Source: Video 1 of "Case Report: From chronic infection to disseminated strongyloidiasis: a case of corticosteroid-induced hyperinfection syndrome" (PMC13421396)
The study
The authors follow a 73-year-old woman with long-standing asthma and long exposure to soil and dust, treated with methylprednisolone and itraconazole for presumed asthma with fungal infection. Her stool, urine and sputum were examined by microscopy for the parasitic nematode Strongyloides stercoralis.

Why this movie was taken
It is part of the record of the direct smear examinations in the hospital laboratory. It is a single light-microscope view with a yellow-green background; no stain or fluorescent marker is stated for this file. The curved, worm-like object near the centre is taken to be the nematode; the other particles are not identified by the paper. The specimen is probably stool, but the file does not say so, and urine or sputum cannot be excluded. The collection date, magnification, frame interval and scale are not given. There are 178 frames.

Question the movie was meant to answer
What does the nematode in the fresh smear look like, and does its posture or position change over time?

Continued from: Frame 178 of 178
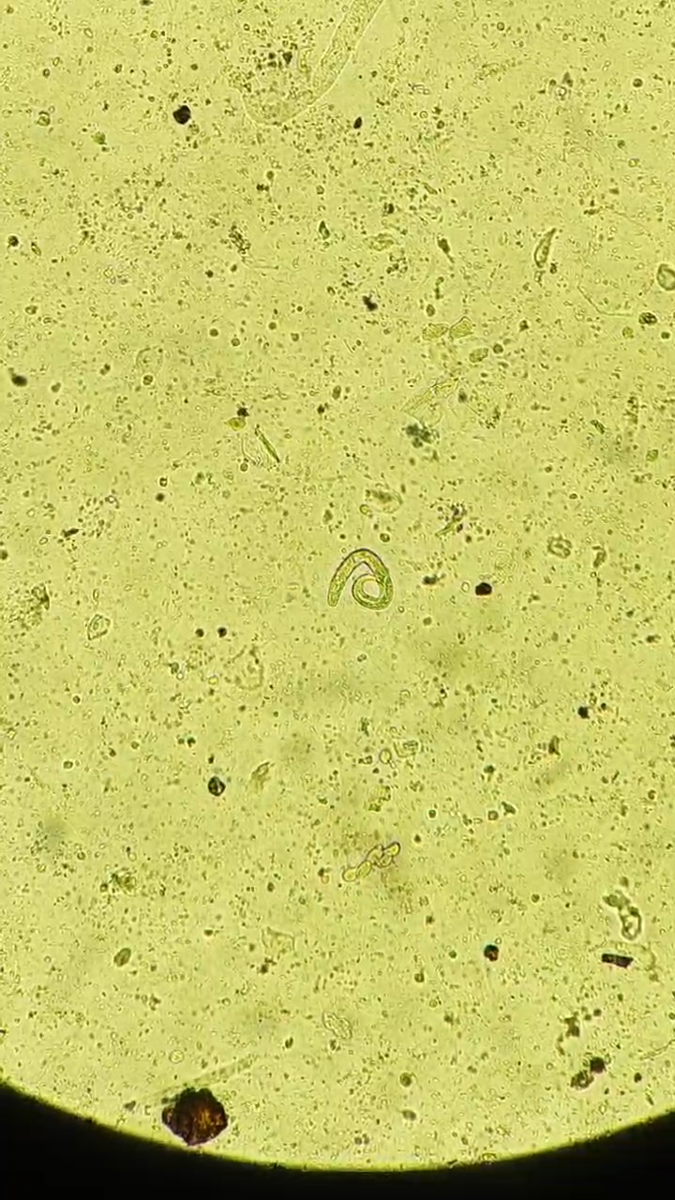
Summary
The larva bends by contracting longitudinal muscle on one side while the other side lengthens, working against its pressurised body cavity and elastic cuticle. This mechanism is known from nematodes generally and is not resolved here. The frame interval is not stated, so times are frame numbers.

At frame 1 the larva holds opposing curves, with a hook at one end and a loop at the other. By frame 24 the hook has opened from its tip. Between frames 25 and 27 the loop snaps into a tighter curl and the midbody arches. By frame 54 the free end has swept steadily through straight to bend the opposite way, leaving nearly the whole body curved to one side. It tightens more slowly, with a brief near-hold around frames 62–69, until about frame 79. Smaller movements follow. The free end turns outward by about frame 90 and back in by about 108. It turns outward again, with a broadening of the arch, by about 134. After a hold, the coil and arch tighten up to about 163, and then the free arm closes by about 174. The other end stays coiled from frame 27 on, though the coil flattens and rounds up. The larva gains no clear ground, probably because no bend visibly travels along its body.

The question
The movie answers the question about movement clearly, but the one about appearance only partly. Posture changes: the S-like shape of frame 1 becomes a one-sided coil by frames 54–67, and the free end then turns outward (frames 90 and 144) and inward (frames 114 and 178). Because this motion differs from the particles' small shared drift, the larva is alive. Its position hardly changes. The front third is drawn about two body widths toward the coil by frame 54 while the coil moves toward it, and the animal then stays beside the same particles to the end.

The larva looks like a smooth-walled worm, blunt at the free end and tapering at the coiled end, with a granular interior that is probably mostly intestine. Its visible body is about 6% as wide as long, close to rhabditiform first-stage *Strongyloides* larvae (6.9%) and unlike the infective filariform stages (2.8–4.1%) (PMC11784425). The outlines of the pharynx, genital primordium and tail tip are not resolved, so the movie cannot establish the species and makes the stage only probable.

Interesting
1. One end does most of the bending while the other stays coiled (frames 27–178), and twice this end bends past straight to the outside before returning. This could be head probing with sustained muscle tone behind it, or the coil could be held by local weakness or adhesion. I am confident of the asymmetry, fairly confident that the free end is the head, and unsure of the cause. Higher magnification would identify the ends, and gentle touch or fluid flow would test whether the coil can release.

2. Bends after the sweep completed by frame 54 are smaller, about half to one body width at the tip against nearly four in the later part of the sweep alone (frames 31–54). Fatigue, cooling, drug exposure or ordinary variation could explain this; itraconazole is an antifungal, and no drug effect is shown. I am fairly sure of the decline, but it comes from one larva. Longer timed recordings of many larvae, at controlled temperature and with and without drug, would separate these causes.

3. A pale gap near the arch keeps its place along the body, about 30% of the visible length from the free tip, from frame 23 onward. It is visible before the arch sharpens there, so refraction at the bend is an unlikely cause. If the free end is the head, this matches the pharynx–intestine junction of a rhabditiform larva, whose pharynx is about 30% of its length, better than the genital primordium, which lies about halfway along (PMC11784425). My confidence is moderate. Iodine staining or interference contrast of a straightened larva would test it, with PCR to confirm the species.

